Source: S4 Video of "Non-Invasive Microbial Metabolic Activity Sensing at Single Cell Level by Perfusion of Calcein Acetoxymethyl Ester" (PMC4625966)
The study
The authors grow wild-type Corynebacterium glutamicum as single-layer microcolonies in 1 µm high microfluidic chambers at 30 °C. They perfuse calcein acetoxymethyl ester (CAM) continuously and follow single cells under nutrient limitation or antibiotics. Esterases inside the cell turn CAM into violet-fluorescent calcein, so the signal reflects both its production and its loss from the cell.

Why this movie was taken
It is one of two antibiotic tests. A colony first grows in complex medium (BHI), is exposed for one hour to 10 µg/mL chloramphenicol, which inhibits protein synthesis, and is then returned to antibiotic-free BHI. Single panel: phase contrast (grey) with calcein fluorescence overlaid, apparently in blue. The label at the top names the medium phase. Standard imaging interval 8 min; printed clock 0.0 to 7.1 hours; scale bar 10 µm. The caption is garbled and also mentions ampicillin, but file order and wording point to chloramphenicol.

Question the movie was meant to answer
Do growth, cell shape and calcein fluorescence of the cells and their descendants change during and after a short chloramphenicol exposure, and how uniformly across the colony?

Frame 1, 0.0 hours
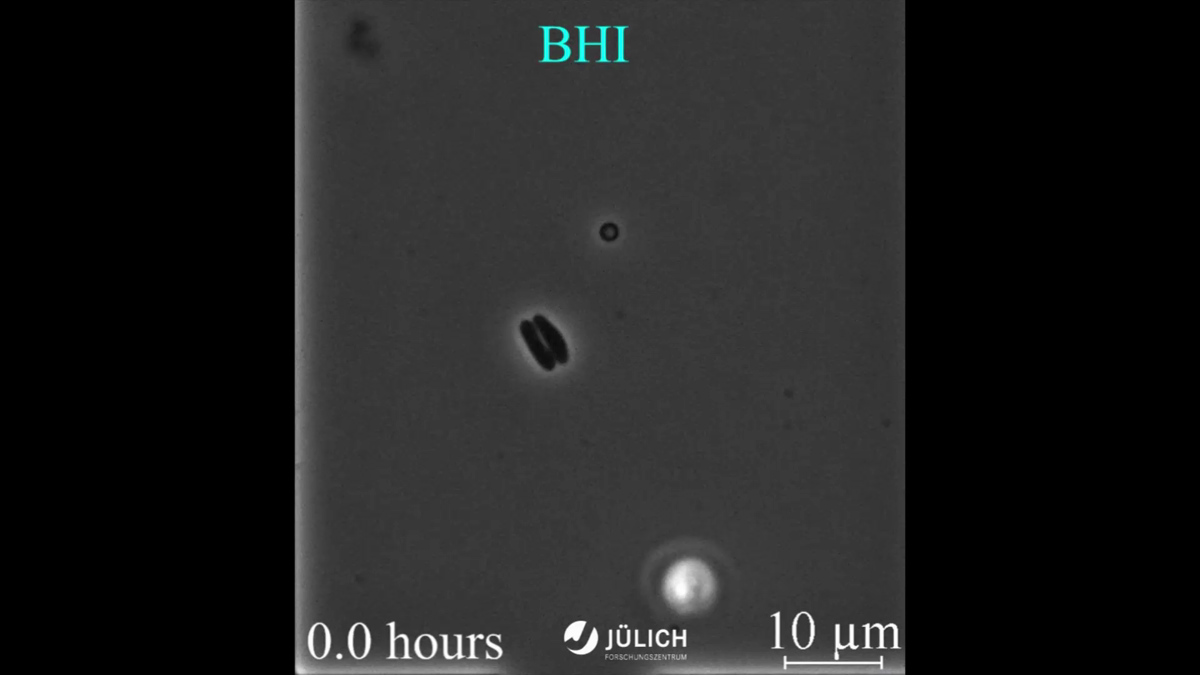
Two rod-shaped *Corynebacterium glutamicum* cells found this colony, confined to a single layer in the shallow chamber and fed fresh BHI. In this species, known from other work, rods elongate by adding wall material at their poles, and daughters separate in an abrupt snap that often leaves them angled or side by side. The two rods here, each roughly 5 to 6 µm long and pressed together lengthwise, are probably sisters from such a division, though the event itself was not filmed.

CAM crosses the envelope uncharged, and esterases inside the cell cut it into charged, fluorescent calcein. The signal therefore balances CAM entry and cleavage against calcein export and dilution by growth. Chloramphenicol will block the ribosome's peptidyl transferase step for an hour, so the test is whether halting protein synthesis stops growth and shifts that balance, and whether all descendants respond and recover alike.

For now the cells appear intact, dense and dark in phase contrast, with smooth outlines and no calcein signal visible above background. That could mean little dye has entered, or that calcein is exported as fast as it forms; it does not show that the cells are inactive. One frame cannot show growth, so this serves as the pre-drug baseline.

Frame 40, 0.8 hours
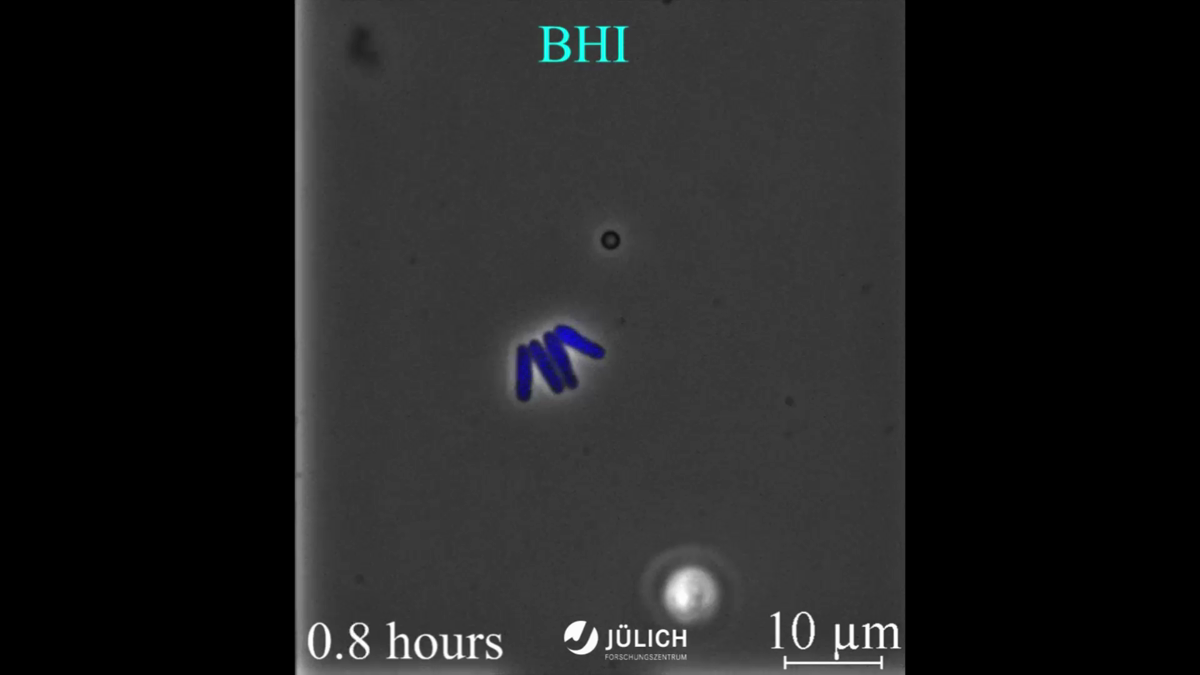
Both founders divide within the first 0.3 hours, and their four daughters then elongate without dividing again, so the colony is growing actively before any drug. Each upper daughter swings outward at the division site, matching the snapping separation described earlier. Each then folds further toward its sister over the next half hour, probably around a remnant of shared outer wall acting as a hinge. The outer daughter on the dimmer side lengthens from roughly 3.7 to 5.6 µm, and the near-simultaneous divisions support the founders being sisters.

Calcein is already clear in both cells by 0.1 hours, so the blank first frame was probably captured before dye arrival or without a fluorescence image, rather than showing strong export. The brighter founder's upper daughter stays brightest, while the dimmer founder's outer daughter starts faintest and partly catches up. Unequal calcein inheritance, CAM uptake, cleavage or export could explain this; the colony is therefore not uniform even unstressed.

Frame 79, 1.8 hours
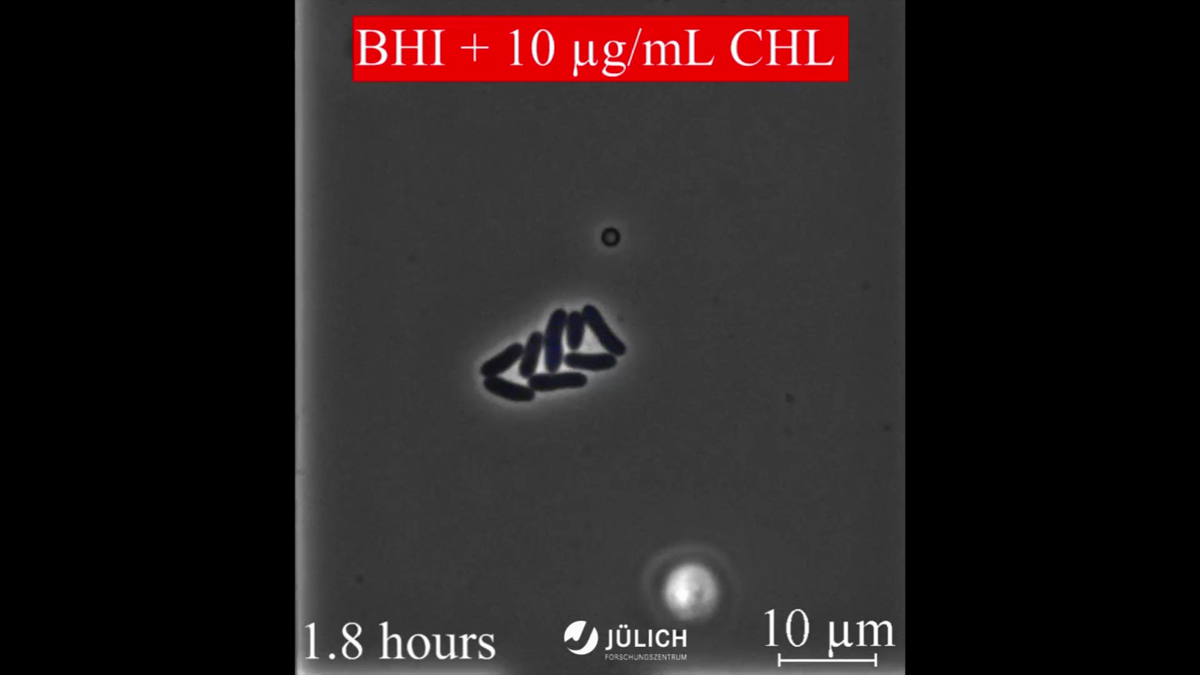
Chloramphenicol slows the colony sharply without visibly damaging it. The four cells become eight by 1.1 hours, when the drug is already labelled as present; these divisions fall around the switch and could have been finished with proteins already made. No cell divides afterward. Elongation falls after about 1.4 hours but does not stop: cells gain roughly 1 to 2 µm per hour, against about 4 µm per hour for an outer cell before the drug. That fits existing wall-building machinery still running while its proteins, and those for division, run short. The cells stay dense and smooth, with no lysis.

Calcein dips around the divisions, rises in every cell at 1.3 hours, then falls in all eight, about sevenfold by 1.8 hours. The colony's summed signal also drops about fivefold, so dye is leaving or being lost faster than it is made. In the untreated BHI colony of the same study, brightness declines by only about a third over this period and the summed signal stays level, as dilution predicts. Translation arrest may leave more energy for export; reduced CAM entry or cleavage, or a lower dye supply after the medium switch, could contribute. The central cell retains most signal, while probable descendants of the earlier brightest cell do not, so brightness is not simply inherited.

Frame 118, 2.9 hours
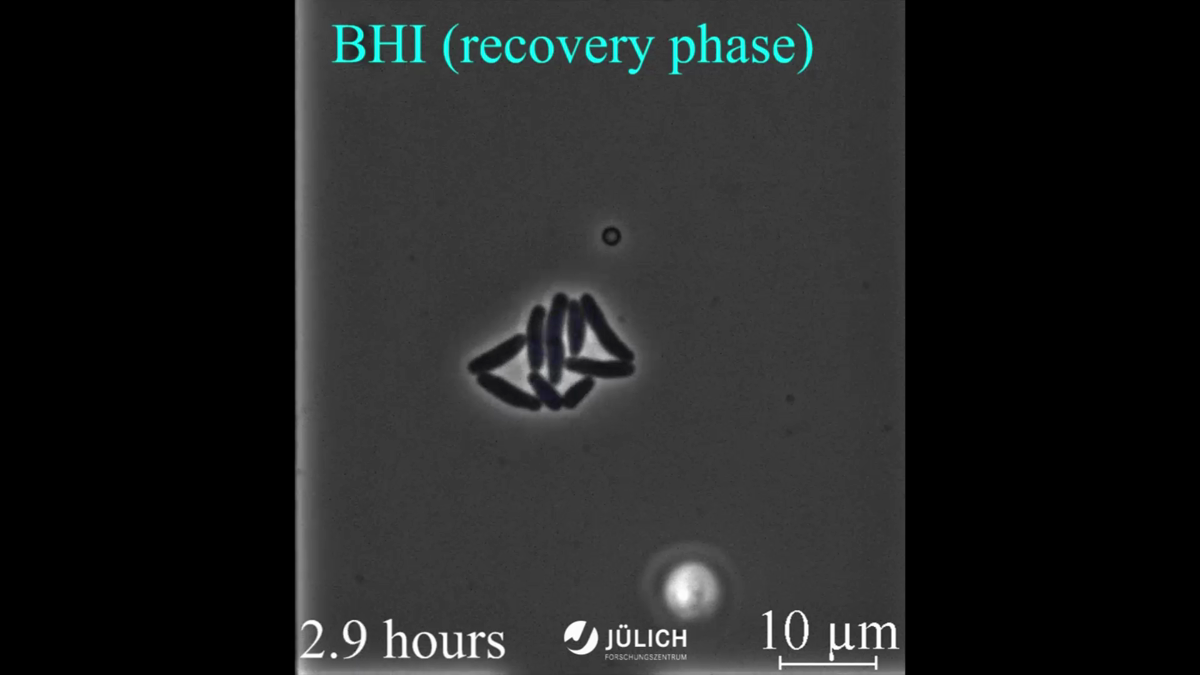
Washing out chloramphenicol lets the colony regain speed, as expected for a drug that binds ribosomes reversibly. The eight cells lengthen slowly until about 2.3 hours, then all visibly elongate, at roughly 2 to 2.7 µm per hour. The delay probably reflects drug leaving the cells and the rebuilding of short-lived growth proteins.

Elongation recovers ahead of division: the central cell reaches roughly 9 µm undivided, well beyond its length under the drug. Only the cell at the colony's lower edge divides, between 2.7 and 2.9 hours, and its daughters snap into a V, making nine cells. Septa are probably closing unseen elsewhere.

Calcein sinks to about background by 2.1 to 2.5 hours, then returns faintly in the three central cells and in one of the new daughters, but hardly in its sister or the outer cells. This lag weakens a simple interruption of dye during the drug phase. The lower-edge cell already carries slightly more dye in one half at 2.7 hours, before it snaps, and the upper inner cell shows an abrupt step between a dye-containing half and a dark one while still a single straight rod. Freely diffusing dye would even out along an open cell, so a closed septum has probably made two compartments that differ in permeability, cleavage or export.

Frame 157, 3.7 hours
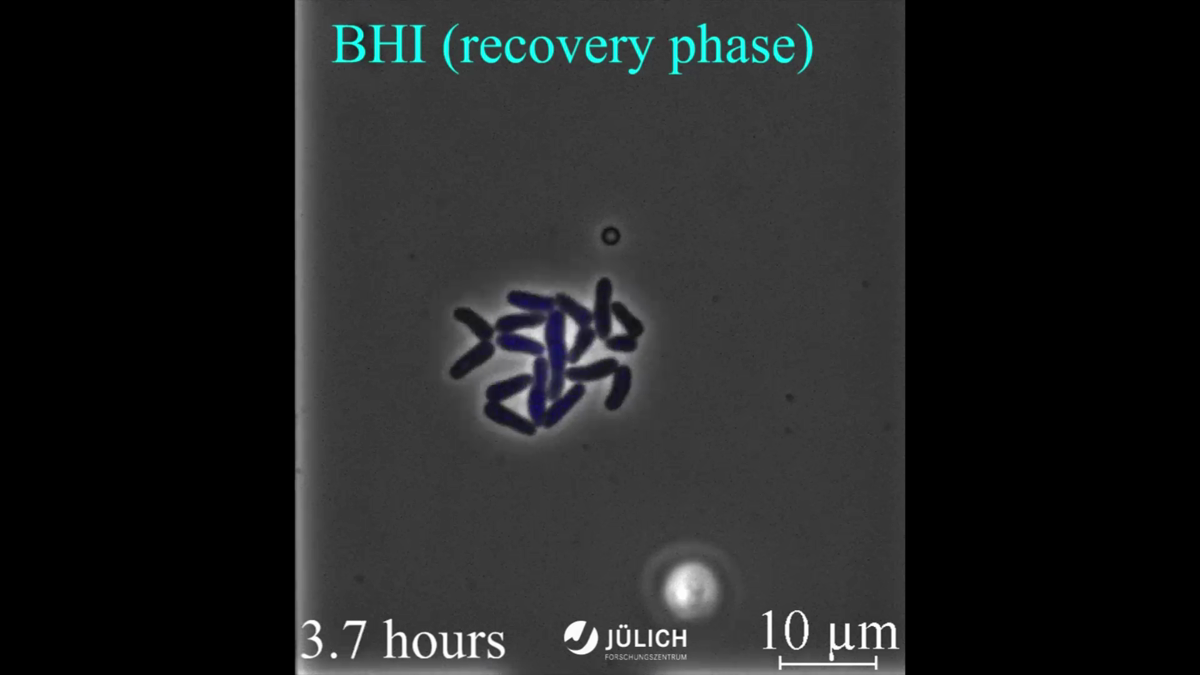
The recovering colony now catches up on delayed divisions, going from nine cells to about 17 while its biomass rises by under half. The upper inner cell divides by 3.0 hours, giving a dim upper and a brighter lower daughter exactly as its unequal halves foreshadowed. The long outer rod divides by 3.3, two more by 3.5 and the rest of the undivided cells by 3.7, mostly snapping into Vs. The central cell exceeds 10 µm before releasing a short upper daughter, leaving a segment of about 9 µm that may contain a further septum. One daughter of the long outer rod divides again within about 0.4 hours of birth, which favours septa maturing unseen during the elongation-first phase.

Calcein rises although the cells keep growing, so net accumulation outpaces dilution. The central lineage and its neighbours lead, while both daughters of the leftmost rod stay dim. Exposed outer cells should receive CAM easily, so shortage of dye is an unlikely cause; envelope permeability, esterase or export differences are likelier. The dimmer lower-edge sister largely catches up, so that inequality was mostly a temporary difference in timing.

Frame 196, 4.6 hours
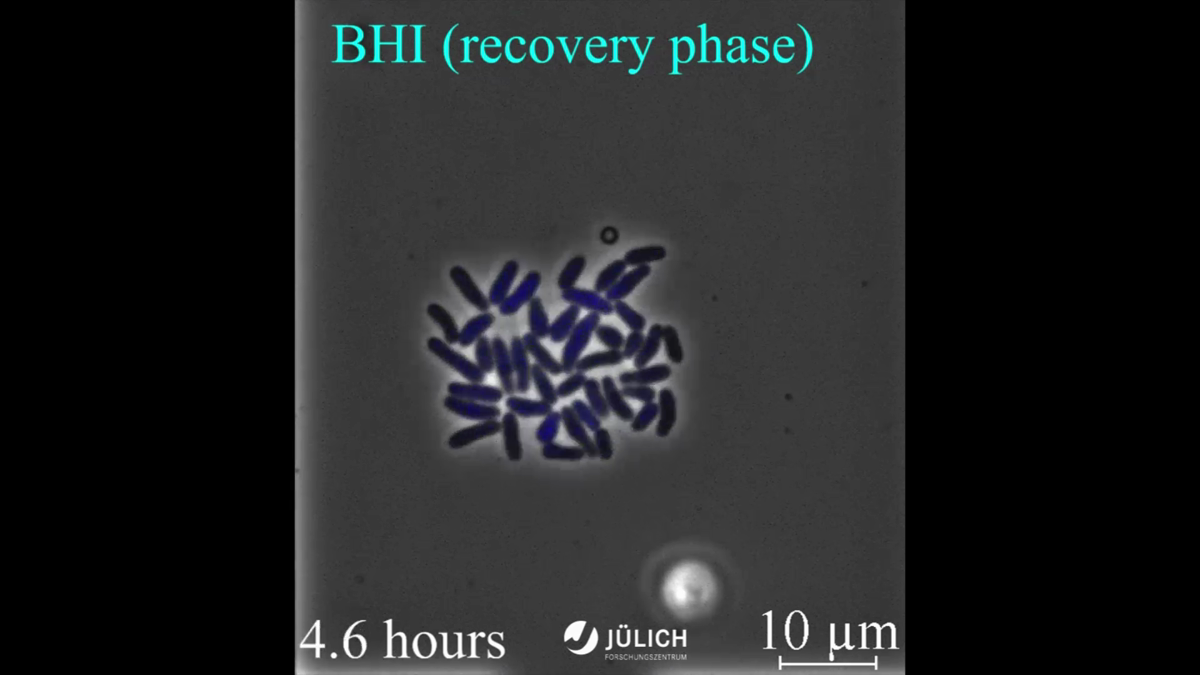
Recovery reaches full vegetative growth during this interval. Cell number rises from about 17 to roughly 42 in 0.9 hours, one doubling every 40 minutes or so, but biomass only about doubles, so part of the increase is long cells being cut to normal size. Biomass growth is still slow before about 4.2 hours and then doubles in roughly 50 minutes, close to the pre-drug pace and to the untreated BHI colony of the same study. Divisions still come in loose waves: a first ends by 3.9 hours, cells mostly elongate until about 4.1, then many snap apart by 4.6. The drug delay may have partly synchronised them. The long central segment splits by 3.8 hours, supporting the further septum proposed earlier, and most cells are now about 3 to 5.5 µm long. None lyses.

Calcein has returned to most cells at a moderate level, so production roughly keeps pace with export and dilution. The leftmost dim pair lengthens, folds nearly parallel and divides around 4.3 hours, and some inner descendants brighten. Their dimness was therefore partly delayed recovery, not fixed inheritance. Several outermost cells remain dim, while a few cells, including probable central descendants, stay brightest, leaving permeability or export differences as likely causes.

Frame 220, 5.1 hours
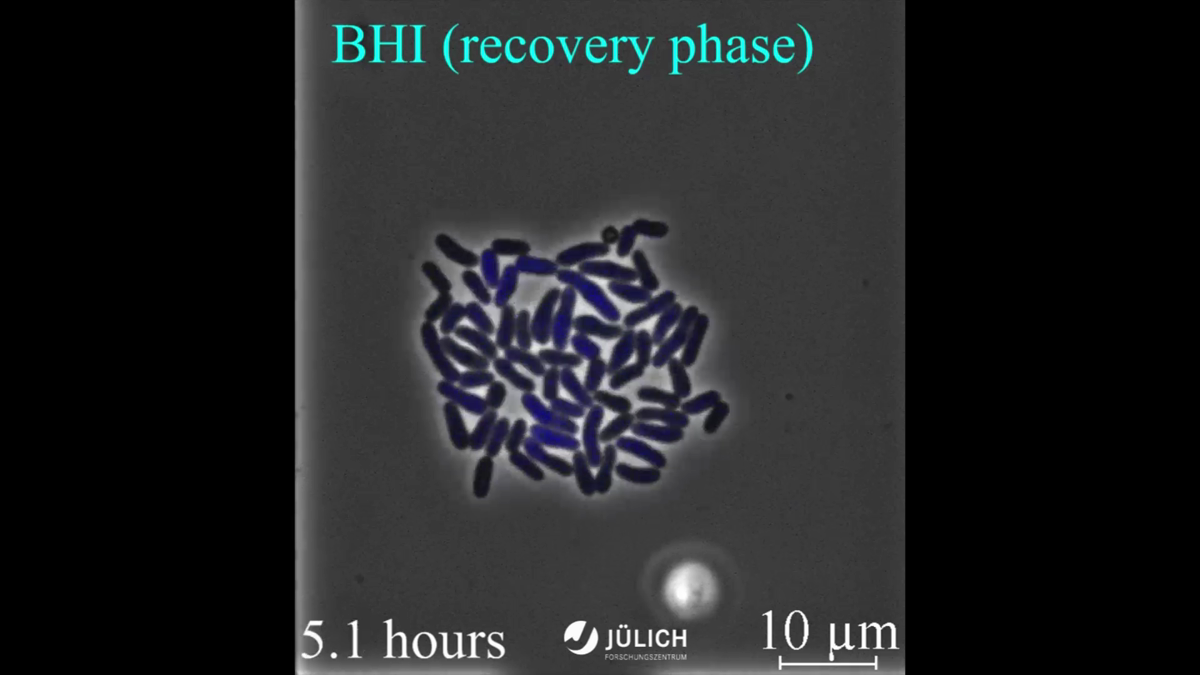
The colony sustains vegetative growth, rising from about 42 to roughly 67 cells in half an hour, a doubling every 50 minutes or so. Divisions occur throughout the interval, so any synchrony left by the drug is fading. Daughters keep snapping into Vs, opening gaps between them rather than packing tightly, and no cell lyses.

Calcein remains uneven, and division can sharpen the difference. Of the two bright sisters near the upper left margin, one is only somewhat dimmer at its outer end at 4.9 hours, yet by 5.0 has divided into a bright inner daughter and an outer one with about a sixth of its signal; the other divides by 5.1 into two still-bright daughters. Growth dilution cannot act that fast, and both daughters are bathed in the same medium, so export or leakage from the dim compartment is likelier. On the left, an evenly bright rod about 6 µm long divides by 5.1 hours into a longer bright cell and a short, broad one of roughly 2.8 µm with less than half the signal. *C. glutamicum* septa are often off-centre (PMC3566199), so the unequal length itself is not abnormal. A bright upper cell lengthens from about 5 to over 7 µm without visibly dividing, so strong calcein accumulation is compatible with active elongation. Many outer cells stay dim yet divide, so dimness does not mean poor recovery.

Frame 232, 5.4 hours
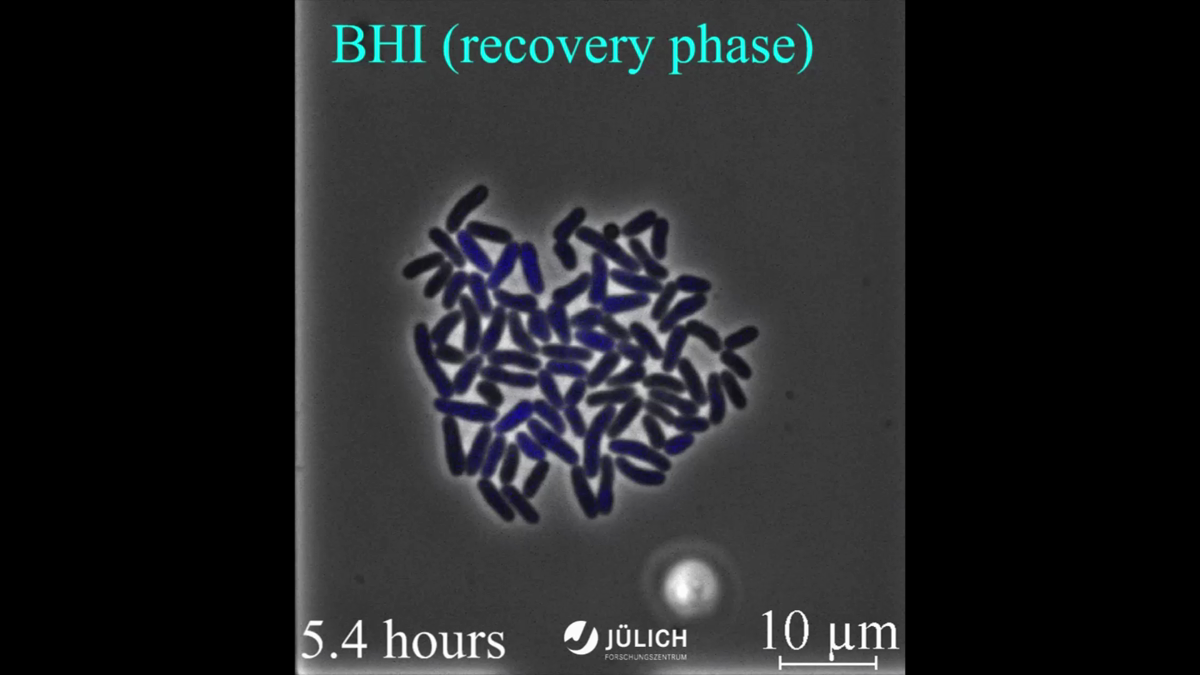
The colony keeps growing as cells continue to elongate and snap apart, reaching roughly 80 cells. Biomass rises by about a quarter in the same quarter of an hour, so growth is not slowing. Snapping Vs, such as the one formed by 5.4 hours from a dim rod at the upper margin, swing neighbours aside and help open gaps.

Calcein heterogeneity persists. The long bright upper cell divides by 5.3 hours into a fairly bright daughter and a dimmer one; its two halves already differed by about a third at 5.1 hours, so again the inequality precedes separation. In contrast, the three bright cells near the upper left margin lengthen from about 3.6–4.4 to 5 µm and stay bright, so their net calcein accumulation roughly offsets dilution. The short, broad daughter on the left loses most of its remaining dye and falls to about background, while its sister stays bright and elongates; loss of the dye or failure to make it therefore follows one sister and not the neighbourhood. Dim outer cells still grow and no cell lyses.

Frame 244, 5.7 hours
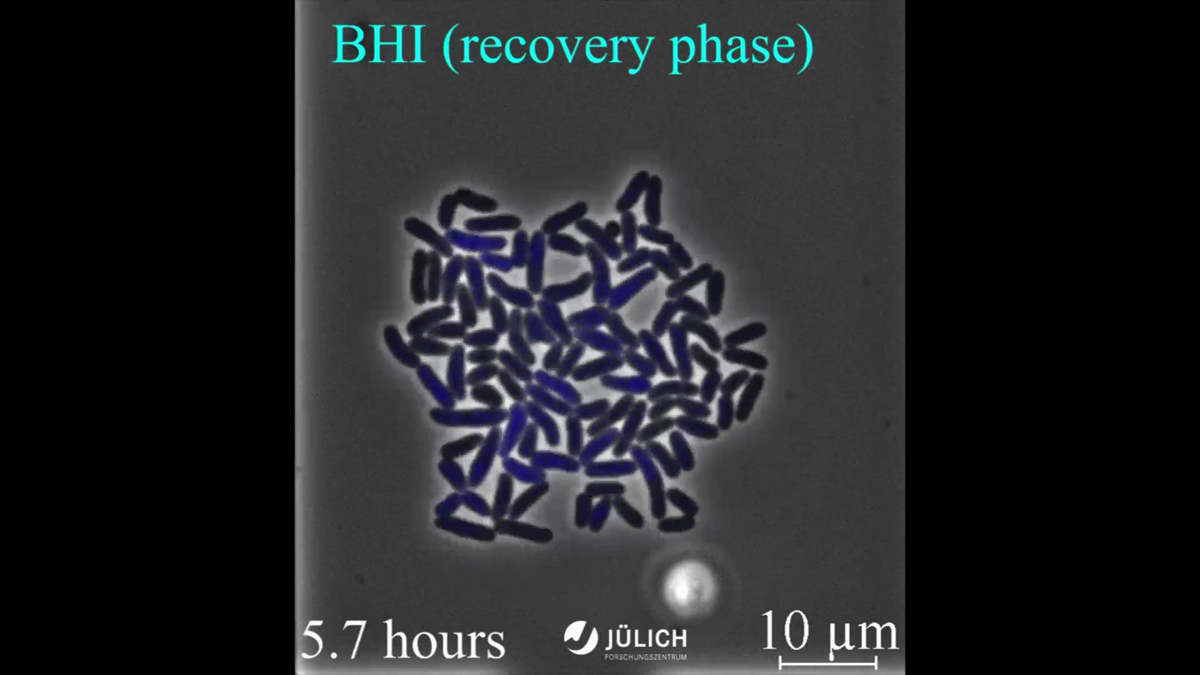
The colony keeps growing exponentially, reaching roughly 100 cells. That fits a doubling time of about 50 minutes. Divisions cluster at the dim margin: the lower-edge pair splits by 5.5 hours, and by 5.7 a long rod at the upper left and a curved one at the lower right snap into Vs. These expose more edge and widen gaps inside.

Calcein changes with and without division. Of the three bright upper-left cells, one lengthens to about 6 µm and stays bright, one divides into a brighter and a dimmer daughter, and the third lengthens by only about a fifth yet clearly dims without visible separation. Dilution alone probably cannot explain that dimming, so its loss or production balance likely shifted, perhaps through export or an unseen septum. The long left rod, the bright sister of the short broad cell, reaches 7.5 µm still unsplit, so division timing also varies. The broad cell beside it stays close to background in calcein. No cell lyses.

